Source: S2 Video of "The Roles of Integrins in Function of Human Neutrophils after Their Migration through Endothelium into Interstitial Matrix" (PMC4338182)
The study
The authors grow human umbilical vein endothelial cells on collagen type I gels, treat them with tumour necrosis factor-α (TNF), add neutrophils freshly isolated from healthy donors' blood, and examine the behaviour and function of neutrophils that have crossed the endothelium into the gel, including the roles of integrins.

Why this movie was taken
To look directly at neutrophils in the gel 24 h after they were added to endothelium treated with 100 U/ml TNF for 4 h. Non-adherent cells were washed off after 10 min. No integrin-blocking agent is mentioned for this movie. Single panel, phase contrast, no fluorescent marker, 37°C, one field in a central region of the gel, about half-way into its depth. Cells above or below the focal plane appear out of focus. The recording lasts 10 min; the caption says one image per minute, but the file has 61 frames, so the frame interval is unsure (about 10 s if they evenly span 10 min). No clock or scale bar is visible.

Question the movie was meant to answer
What do neutrophils in the gel do over 10 min, a day after being added, in terms of position and shape, and do individual cells differ?

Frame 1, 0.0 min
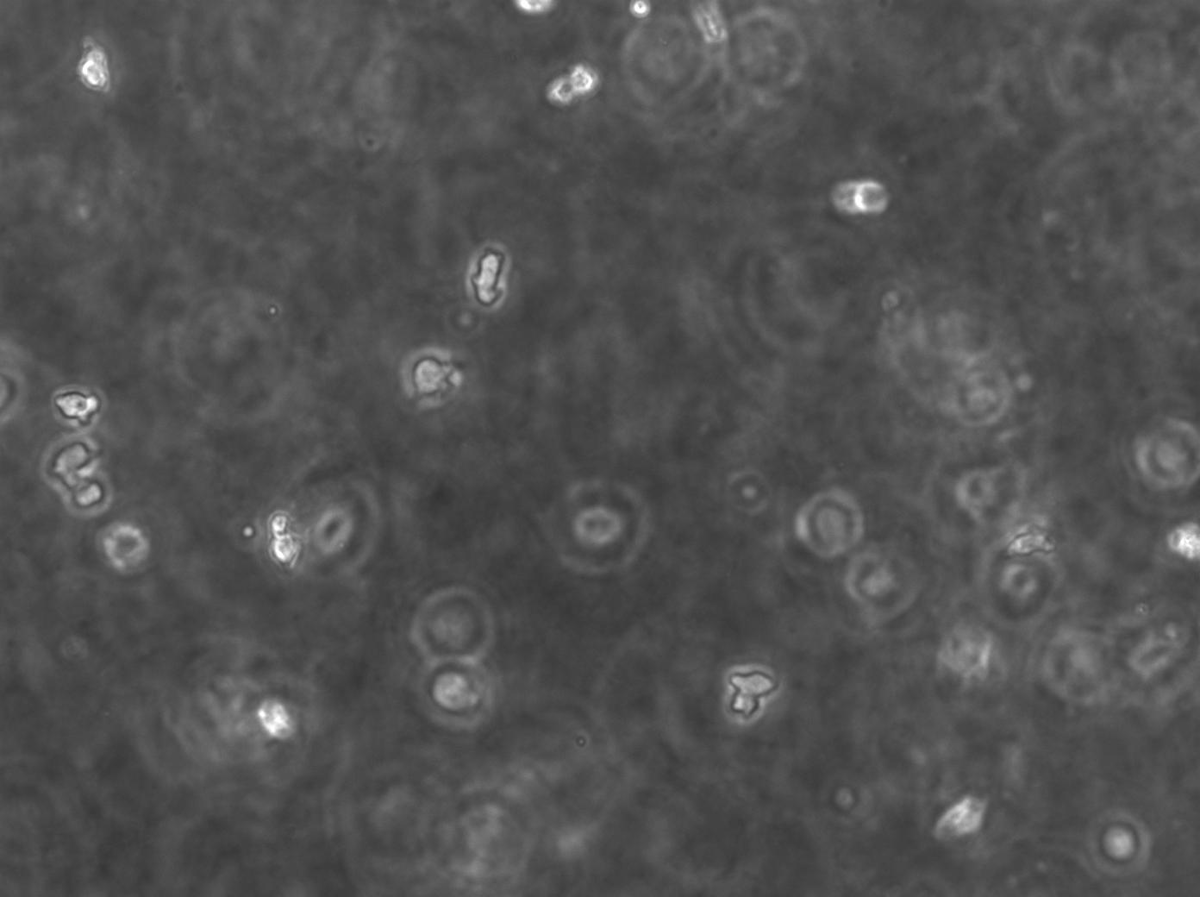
These are human neutrophils that have crossed a cytokine-activated endothelium and now sit in the collagen I matrix beneath it. From other work, TNF makes endothelial cells display selectins and ICAM-1 and present chemokines such as IL-8; neutrophils are captured, arrest through β2 integrins and squeeze through. Inside a fibrous gel they typically crawl as amoeboid cells: actin polymerisation pushes out a front, myosin contraction draws up the rear, and the soft lobed nucleus passes through pores, often with little need for strong integrin adhesion. Isolated neutrophils often become apoptotic within about a day, although transmigration and endothelial factors can prolong survival. At 24 h, then, the movie asks which cells can still move and reshape.

The population is scattered through the gel's depth, with sharp cells in the focal plane and ringed, blurred ones above or below it. Focused cells already differ: some are elongated, constricted into two lobes or irregular with short projections, as the three-pronged cell in the lower centre shows, suggesting active cortices or squeezing between fibres. Others look compact and rounded, which could mean resting, dying or simply defocused cells. One frame cannot separate these possibilities, nor tell a two-lobed cell from two touching cells; movement will.

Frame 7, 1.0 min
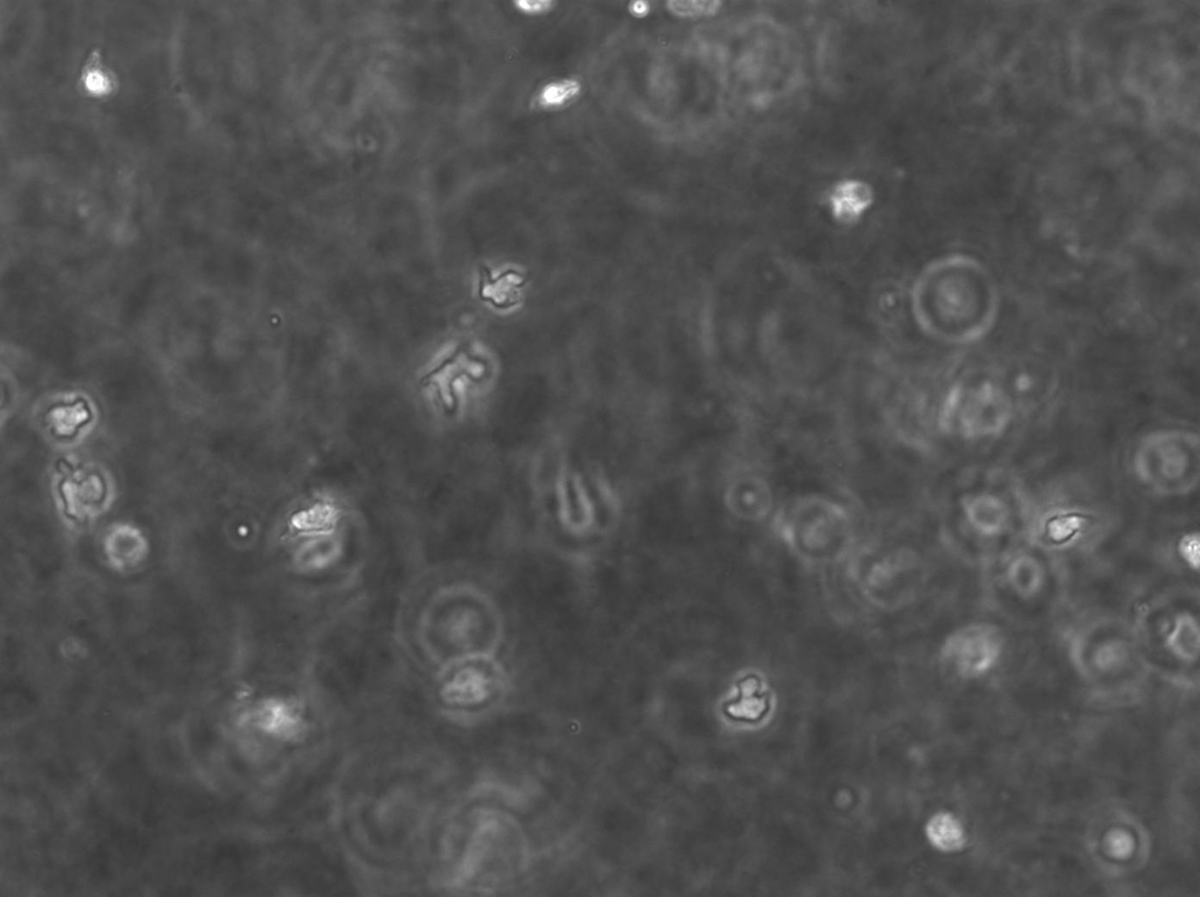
Many of these neutrophils are alive and actively remodelling their cortices, but shape change outpaces travel. The cell left of centre turns from a rounded body into a branched one with several arms, while its upper neighbour shortens from a two-lobed rod into a compact, pronged cell; both stay within about a cell length of where they began. Local actin-driven protrusion and myosin contraction probably compete around each cell, with no stable front.

In the left-hand cluster, a cell empties its outer lobe into a body that broadens across a small round lobe beside it, until a single outline remains. The small lobe keeps its place until it is covered. It may be part of this cell, held at a constriction, or a separate small body that the cell is climbing over; the outlines do not yet separate these. The two-lobed cell near the top becomes a single spindle. A few cells do travel: a two-lobed one at left shifts nearly a cell length to lie against or over a defocused neighbour.

By contrast, the rounded cells below the left cluster and at lower right barely change. They may be quiescent or dying; one minute cannot tell.

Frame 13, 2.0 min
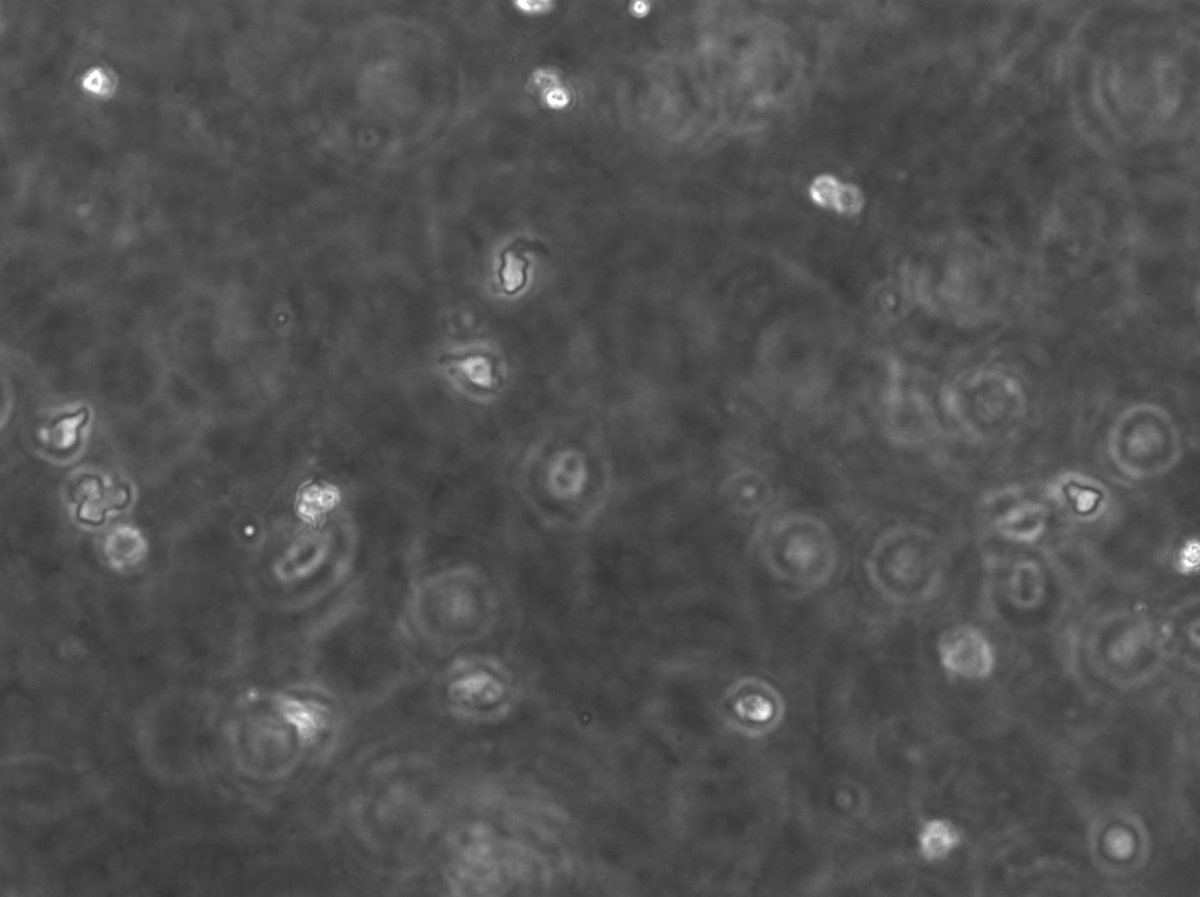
The motile neutrophils keep replacing one protrusion with another, so vigorous cortical activity yields only short steps. The branched cell left of centre withdraws most of its arms into one compact body with a single thin side arm, probably as actomyosin contraction overcomes competing fronts. On the right, a focused cell rounds up, then pushes out a new front at an angle to its old axis and shifts about a cell length.

The bright upper-right cell extends a lobe to one side while its lower lobe shrinks, consistent with cytoplasm flowing through a waist. The top cell rounds, then buds a second lobe again: two-lobed shapes are transient, whether from squeezing through pores or from pressure-driven blebbing.

The overlapping pair left of centre draws apart, showing two separate cells. Some ringed cells sharpen or fade, probably by moving in depth. The three-pronged cell becomes a smooth oval, so roundness can be a passing state; the rounded cell below the left cluster still barely changes.

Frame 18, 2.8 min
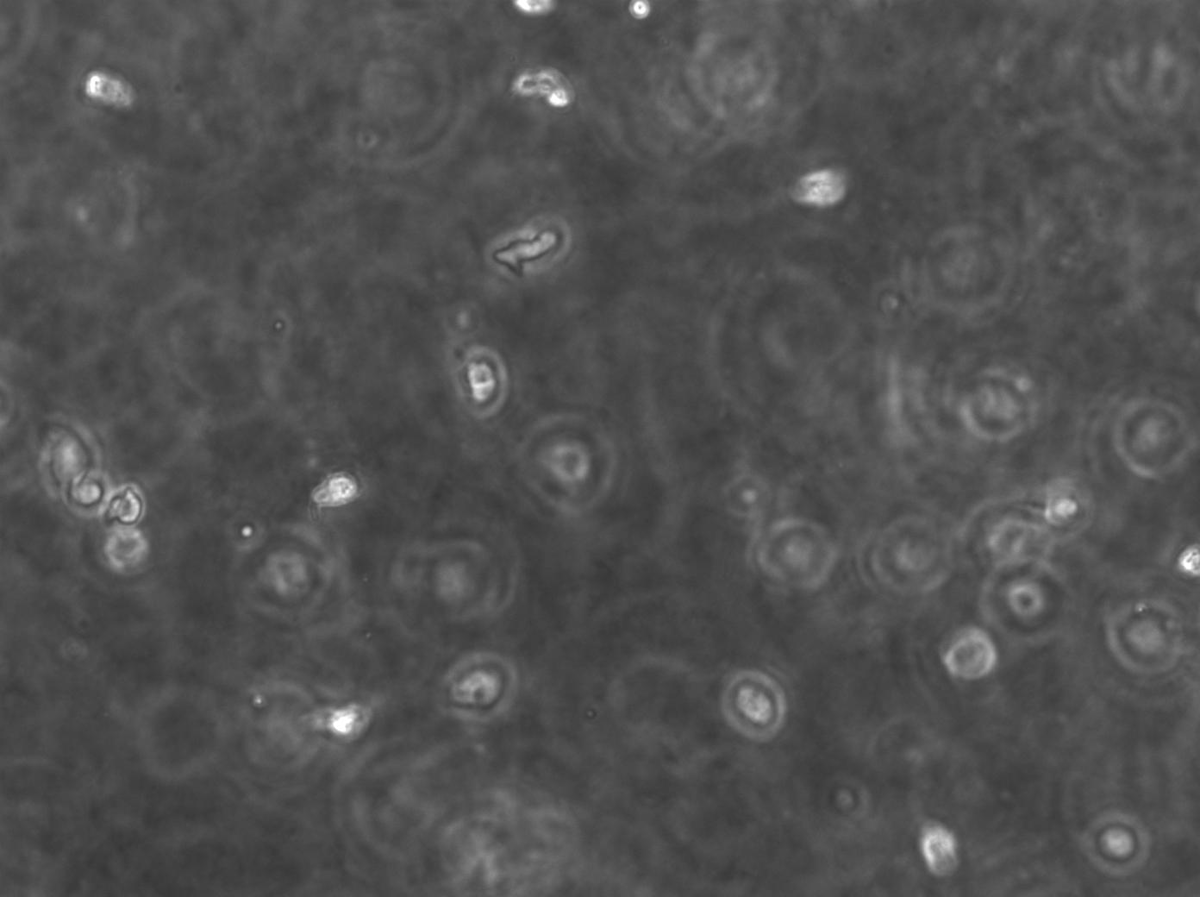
At least one neutrophil now completes a whole crawling step. The elongated cell at lower left stretches away from the ringed cell it overlapped, then gathers into a compact body at the leading end, about a cell length on, within about 50 s. Front extension followed by rear contraction, probably by myosin, would move it this way. The upper-centre cell instead sends out opposing arms at right angles to its old axis and becomes a slanted rod with a forked end. Its fronts still compete, with little net travel.

In the left cluster, the irregular cell narrows at a waist until two bodies seem joined by little or nothing. Neutrophils do not divide, and the small round body uncovered here sits exactly where the small round lobe sat at the start. The simplest reading is that a crawling cell covered a stationary small body and has now moved off it; a cell threaded through a fixed tight gap remains possible. The cluster's upper cell meanwhile slides down toward this body and blurs, probably by moving out of the focal plane.

The upper-right cell merges its lobes into one body, and the lower-centre oval cell turns irregular, then oval again, confirming that roundness can be transient. The round cell below the left cluster still holds its place and shape.

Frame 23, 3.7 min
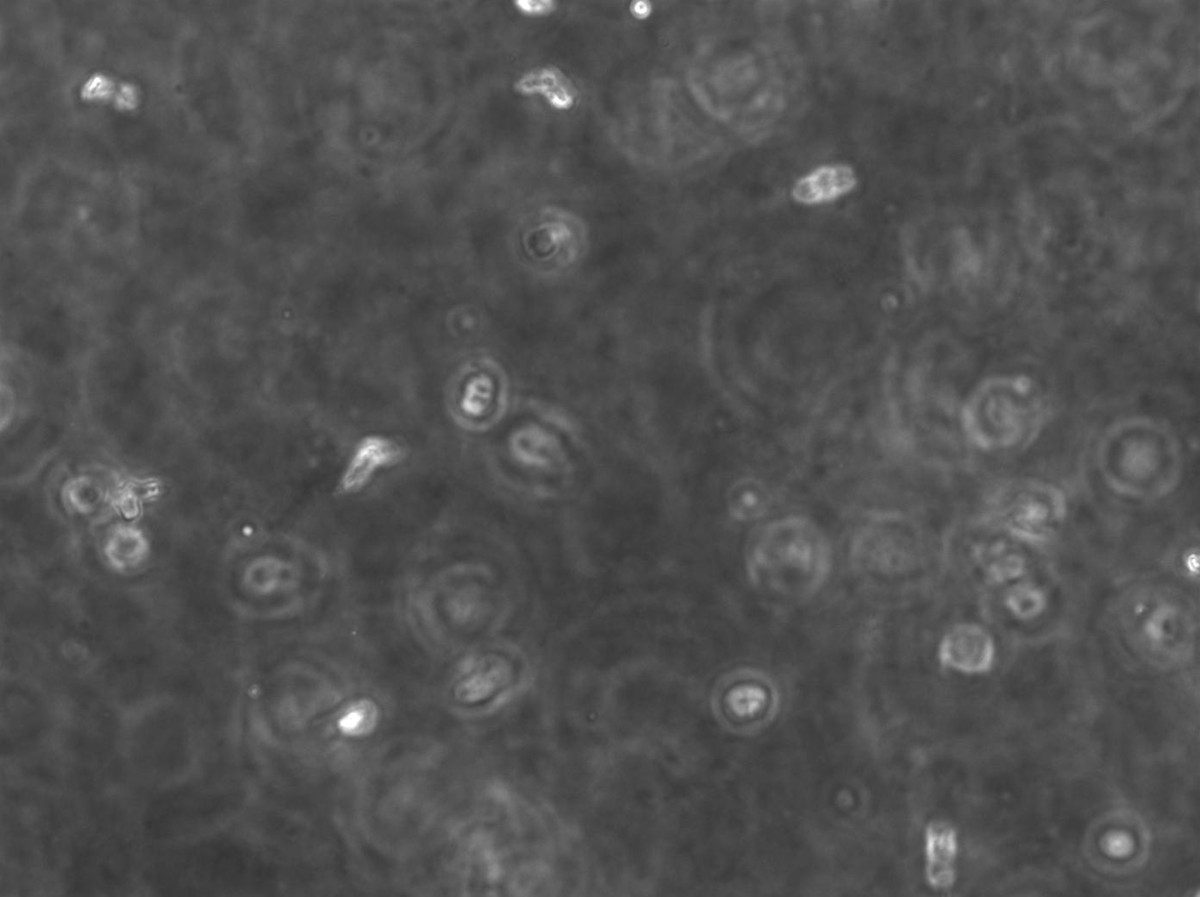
Crawling neutrophils can turn by replacing one front with another at a new angle. The cell left of centre that earlier drew away from its ringed neighbour, not the branched cell above it, first lengthens along its old axis and shortens again. It then pushes out a lobe obliquely and, within about 20 s, shifts much of its body into it, leaving a tapered rear. It has moved about a cell length. Actin or a pressure-driven bleb probably opens the new path, and rear contraction then moves the contents forward. The lower-left cell also extends and gathers again, but advances only slightly.

In the left cluster, the blurred upper cell slides over the small round body and rounds into a ring there, so two separate objects overlap; it was already a distinct cell before it arrived. The neighbouring cell sprouts branched arms with little displacement.

The upper-centre cell gives up its forked rod shape and rounds into a ringed body, perhaps also shifting in depth, while the upper-left cell becomes two-lobed. Out of the focal plane, the ringed cell near the middle of the field glides about a cell length and comes up beside the formerly branched cell, so travel as well as reshaping extends beyond the focused cells. The round cells below the left cluster and at lower right remain nearly static, which strengthens the contrast between cells.

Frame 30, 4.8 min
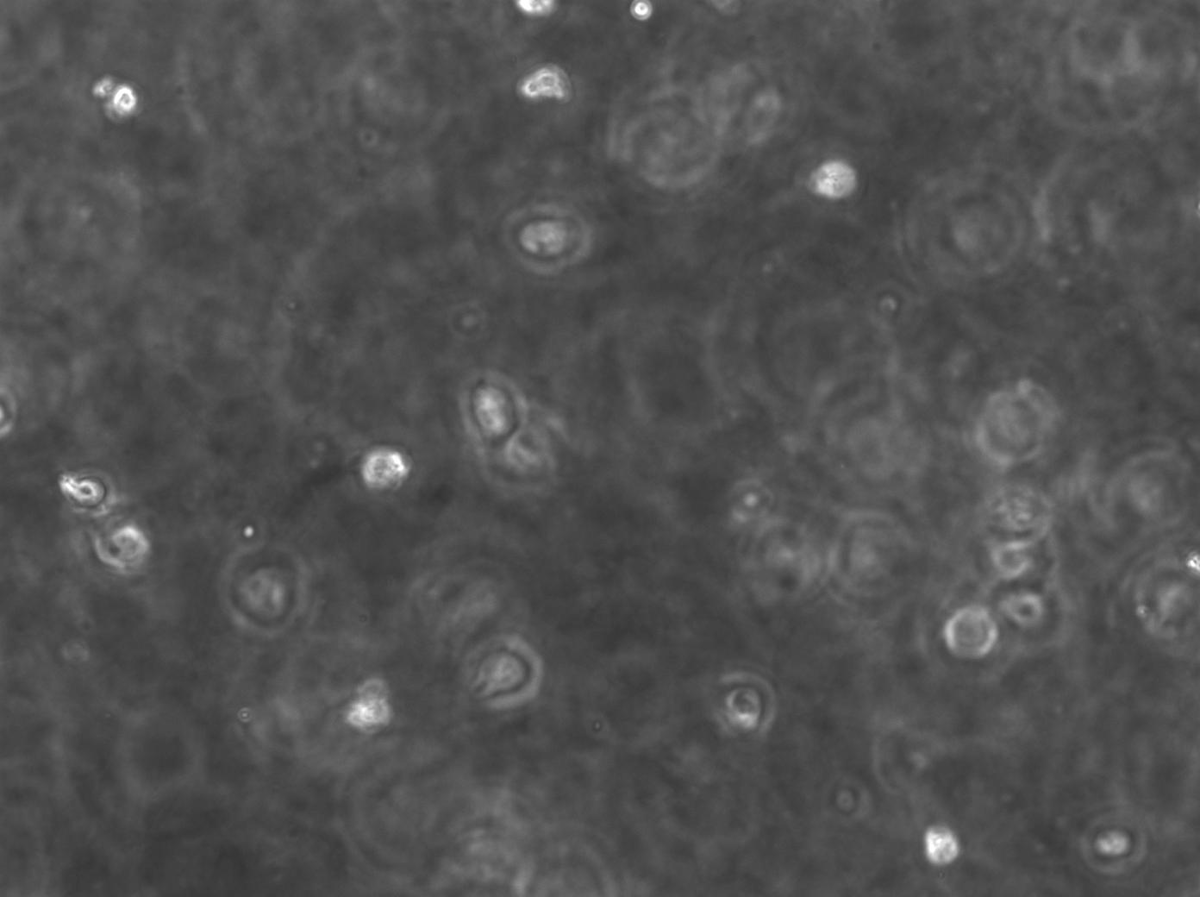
Several neutrophils are now in a contraction phase, pulling extended bodies back into compact ones, probably as actomyosin squeezes the cortex faster than fronts are renewed. The turning cell left of centre draws in its tapered rear within about 10 s, folds around a brief side lobe and rounds up, completing its turn. The bottom-right rod gathers into its upper end and the upper-right cell shortens almost to a sphere. The lower-left cell stretches back and then bunches up, with little net gain.

In the upper-left two-lobed cell, one lobe shrinks while the other swells, good evidence for one cell moving its contents through a waist.

In the left cluster, the branched cell withdraws its arms, moves back over the small round body and puts out a pointed projection on the far side, reversing its direction. The blurred cell that had covered this body comes out below it, stretches toward the round cell beneath the cluster and draws itself onto it. The round cell therefore looks larger and irregular because a neighbour now overlaps it; its own shape can no longer be judged. Near the centre, the defocused ringed cell has come to lie against its compact neighbour.

I should soften my "static" label for the lower-right round cell, which becomes oval only at the end of this interval; it had probably been quiescent rather than dead.

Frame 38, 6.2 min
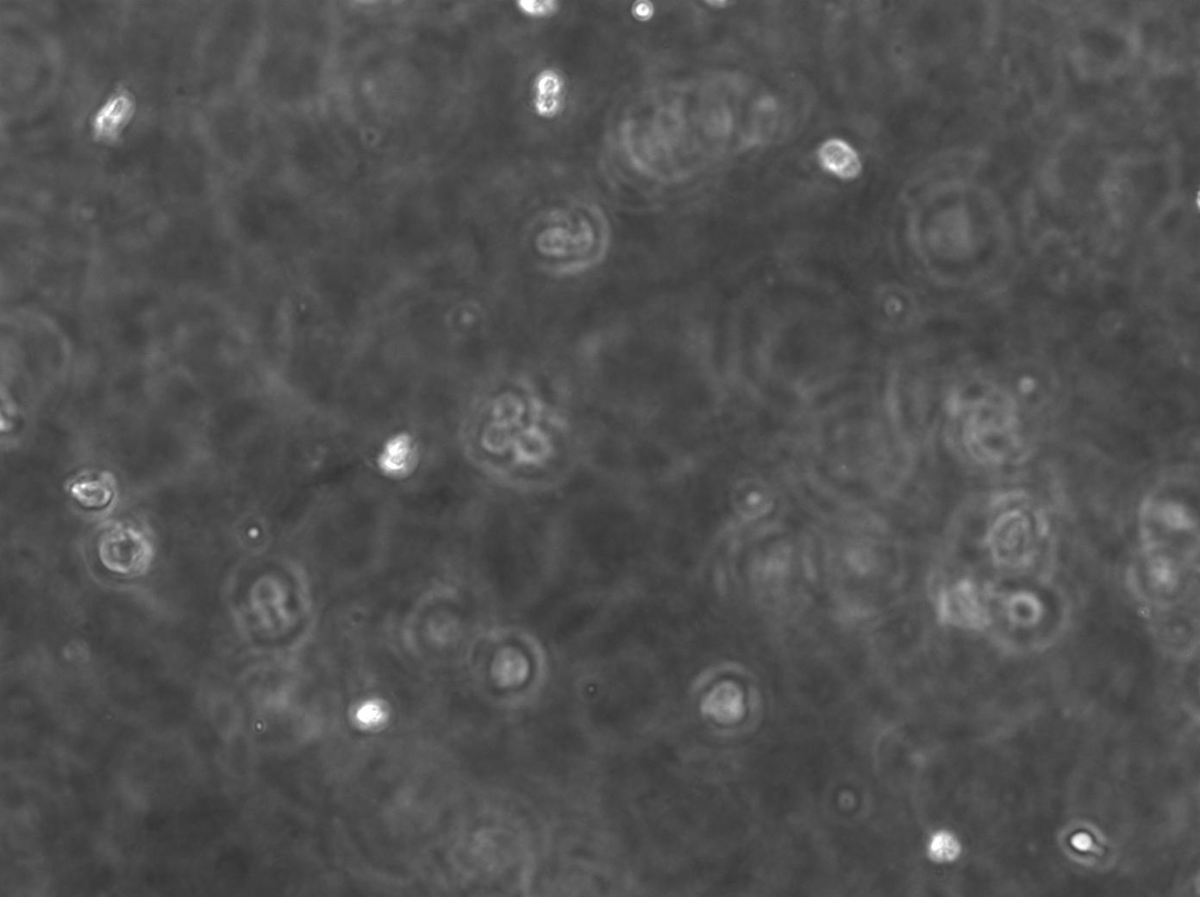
Neutrophils leave the contraction phase at different times and start protruding again, so each cell seems to run its own cycle. The upper-right cell pushes out a lobe, becomes two-lobed within about 30 s and gathers into a slanted oval, advancing roughly half a cell length. The top cell contracts, then sends out a lobe at right angles to its old axis and keeps a waist, while the upper-left cell's two lobes become one rod.

The lower-left cell quickly raises rounded buds, then draws them in and rounds up without travelling. That suggests pressure-driven blebs, formed where membrane detaches from the cortex and retracted once actin and myosin reassemble beneath it, although thick actin protrusions could look similar.

The once-static lower-right cell sharpens into focus and moves about a cell length, drawing a small tail behind it, so it is better called intermittently active than inert. The round cell below the left cluster shows a lobed interior, but a second cell lies over it, so this is not evidence that it has woken. Beside it, the reversing cell pours into a bright lobe on the far side of the small round body, then flows back over it.

On the right, a defocused ringed cell turns lobed and shifts away from a small bright body, probably a separate particle. Near the centre, the two touching cells merge optically into one lobed mass.

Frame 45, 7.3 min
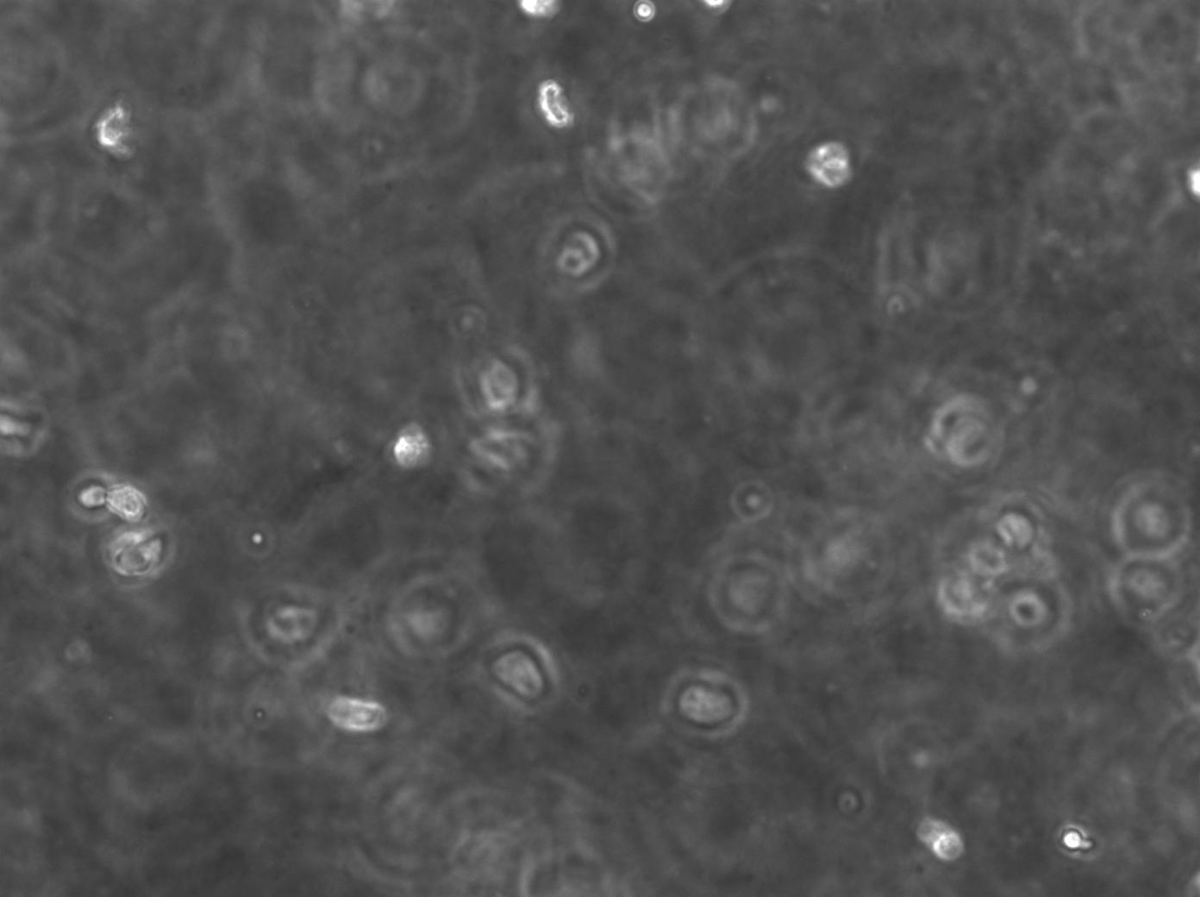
Confined neutrophils are passing between compact and extended shapes within seconds. The lower-left cell, rounded since its blebbing, lengthens into a rod in about 10 s and stays extended for the rest of the interval. A fast release of contracted cortex, with cytoplasm pushed into a new front, would fit this; actin assembly could also contribute.

In the left cluster, the reversing cell stretches across the small round body and then gathers on its other side, leaving the body partly exposed and joined to it at an apparent waist. This body lies where a round body appeared before each earlier crossing, so the two-lobed form is probably a cell leaving a stationary object, not one cell threading a pore. Below it, an angular, dark-edged outline appears within the overlapping pair.

The turning cell left of centre extends briefly and rounds up again, so not every protrusion becomes a step. The lower-centre cell, by contrast, advances about half a cell length with only modest shape change. The tailed lower-right cell moves slightly further, body first, keeping its polarity. The lobed mass near the centre resolves into two bodies, as expected for the two cells that met there earlier, although which is which is lost in the overlap.

